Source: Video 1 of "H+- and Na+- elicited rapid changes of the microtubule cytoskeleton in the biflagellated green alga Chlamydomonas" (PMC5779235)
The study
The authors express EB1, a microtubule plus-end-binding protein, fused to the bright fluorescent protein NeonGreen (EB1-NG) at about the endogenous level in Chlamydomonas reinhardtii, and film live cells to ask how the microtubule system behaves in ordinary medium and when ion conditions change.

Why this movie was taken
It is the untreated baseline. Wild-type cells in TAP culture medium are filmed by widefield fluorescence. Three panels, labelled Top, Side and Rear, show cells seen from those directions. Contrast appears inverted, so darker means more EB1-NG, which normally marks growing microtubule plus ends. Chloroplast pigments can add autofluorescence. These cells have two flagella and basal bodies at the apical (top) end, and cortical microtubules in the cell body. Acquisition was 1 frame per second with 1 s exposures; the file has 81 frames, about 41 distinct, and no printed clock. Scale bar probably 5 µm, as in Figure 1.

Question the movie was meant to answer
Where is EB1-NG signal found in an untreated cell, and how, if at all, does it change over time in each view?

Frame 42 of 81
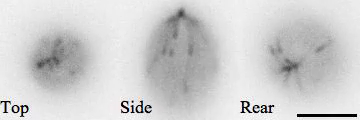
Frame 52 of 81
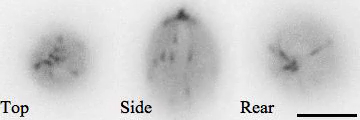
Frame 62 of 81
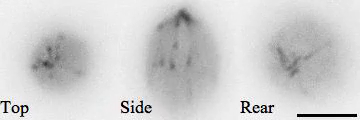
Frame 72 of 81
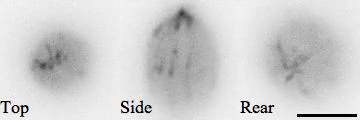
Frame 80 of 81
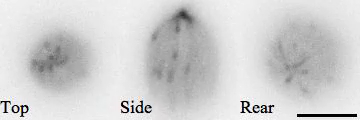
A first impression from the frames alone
An EB1-NG comet becomes a long, faint line of about 2.5 µm, then loses its outer tail much faster than it grew. Seen: around frames 34-42 this is a compact streak, roughly 1.2 µm long. By frames 59-66 it is dimmer and stretches over about 2.5 µm, from near the rim to the patch. Between about frames 66 and 70 (roughly 2 s) the outer 1 µm or more disappears. The remaining arm keeps nearly the same outer limit to frame 80. Established: EB1 usually leaves lattice within seconds, giving a comet whose length is set by growth speed and lattice maturation time. At 0.05-0.1 µm/s, a tail this long would need roughly 25 s or more of retention, far longer than 1 s exposures could smear. Inference: EB1-NG may decorate older lattice or a bundle here, with a sharply bounded segment then converted or lost. A second microtubule following on the same line, or lattice tilting out of focus, could also explain it. The notes treated this as ordinary tail loss.

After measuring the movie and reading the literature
Long faint EB1 line is probably overlapping signals
In one algal cell, a faint line about 2.5 µm long at the rear is probably the fading trail of one growing microtubule tip, joined by eye to a separate spot at the cell edge and to signal near the pole, and its fading is spread over many seconds.

In this untreated Chlamydomonas cell, EB1-NeonGreen marks growing microtubule tips travelling round the cell surface to its rear. The first reader saw one streak become a faint 2.5 µm line, lose its outer micrometre in about 2 s and survive as a shorter arm, and suggested EB1 was held on old lattice. Everything here rests on one line in one cell, with no tubulin label, so the number of microtubules cannot be known.

The line exists. A kymograph along its radius shows one bright comet growing inward at about 0.1 µm/s, matching the paper's mean of 5.8 µm/min. Above a fixed cut-off it spans 2.4-2.7 µm in frames 51-61.

It is not a 25 s tail. At 8 of 8 positions the signal halves in 5-8 s. The outer end is a separate, near-stationary spot at the rim, perhaps microtubule seen end-on or later comets; this is untested. A simulated tail with a half-time of 6-7 s plus a rim spot does read as 2.4-2.6 µm long in frames 55-61.

Three results go against a purely ordinary reading. The line fades more slowly (median half-time 6.5 s at 6 positions) than all 5 Side tracks (medians 3.5-5 s), one of them poor. The rim spot loses about 40% between frames 63 and 65. And shortening near frames 69-71 is faster than the simulation predicts, 0.67 µm observed against 1.1-1.5 µm. However, the underlying drop then is only 1.5-2 SD of noise, lies in the inner part of the tail, and is smaller than earlier drops; most of the tail had faded before frame 66. Late loss of Rear fine detail may add to it, but the left arm lost 17% while the tail lost about half.

The surviving arm is probably at least partly other microtubules. Maxima move outward from the posterior patch, opposite to the comet, and after frame 69 the inner arm lies 0.25-0.5 µm off the original line. This leans toward the reader's own refutation condition of a second tip.

The source prints this cell and line in Figure 1b without comment, and its mean comet profile keeps about 0.27 of peak at 1 µm (n = 18). Exponential tails and comets over 2 µm are known in other cells. I put comet decay plus overlap at about 75%; a second or bundled microtubule on the line would fit within it. Little is left as new.

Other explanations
1. EB1 kept 25 s or more on old lattice, then converted (about 7%). Against: signal halves in 5-8 s at 8 of 8 positions. For: the rim spot lasts over 20 s, but may be geometry or successive comets.
2. Severing or depolymerisation at the end (about 8%). For: rim spot drop at frames 63-65; faster-than-simulated shortening at 69-71. Against: no moving outer front in the kymograph; at 69-71 the weak drop is in the 2.2-3.0 µm bands, not 3.0-3.4. Not excluded without a tubulin label.
3. Focus, tilt or bleaching as the main cause (about 7%). For: Rear fine detail falls from 4.0 to 2.8 over frames 33-81 while Side stays 2.95-3.5. Against: in frames 63-71 the left arm loses 17% and the tail about half. Probably contributes.
4. A second or bundled microtubule (a variant of the main reading, perhaps 35%). For: sharp drop behind the comet between frames 47 and 49 (3.0-3.35 µm, 20.5 to 9.2) and the slower fading than in 5 of 5 Side tracks.
5. Compression or repeated-frame artefact (under 3%): duplicates only, no refresh jump.

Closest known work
Nearest: PMC5779235 (source, opened). Same cell in Fig 1b and mean tail profile in Fig 1c; differs only in not commenting on this line. What is left as new is small: a fading time for one rear comet and a separate rim spot, both n = 1.
PMC13322201 (passages opened): EB1 comets fitted by exponential decay whose length scales with growth rate in interphase cells. Same kind of tail; different cells, no pole overlap.
PMC3672205 (passages opened): EB1 comets of 2.17 µm, and 3.03 µm with VEGF, in HUVECs by immunofluorescence, nearly 20% of VEGF cells with whole-lattice staining. Shows micrometre-long comets are ordinary.
PMC2761489 (passages opened): EB1 prefers GTP-like lattice in vitro; mechanism background.
PMC13229199 (abstract only): EB1 at repaired GTP islands; relevant only to a retained-island reading.
PMC8284659 (abstract only): Tau limits EB1 on axonal lattice.
Harris et al. 2016, cited by the source for Chlamydomonas EB1-NG, was not found by search.

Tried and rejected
Per-frame tip-plus-exponential fits: the first was badly constrained, the second traded decay length (0.5-2.4 µm) against baseline. Exponential fits in time hit the baseline bound at several positions and the mean-tail fit was near-linear and meaningless. Half- and quarter-times replaced them. The first Side comparison used vertical strips that comets enter and leave, giving outliers of 1-13 s; five tracks replaced it, of which one (d, 0.05 µm/s, 0.5 µm travelled) is a poor track. Kymographs of other Rear streaks were too crowded for lifetimes, so there is no Rear-to-Rear comparison. The claim that a constant-lifetime tail fully explains the shortening was tested by simulation and not upheld for frames 69-71. Video 4 was not quantified because the cell moves.

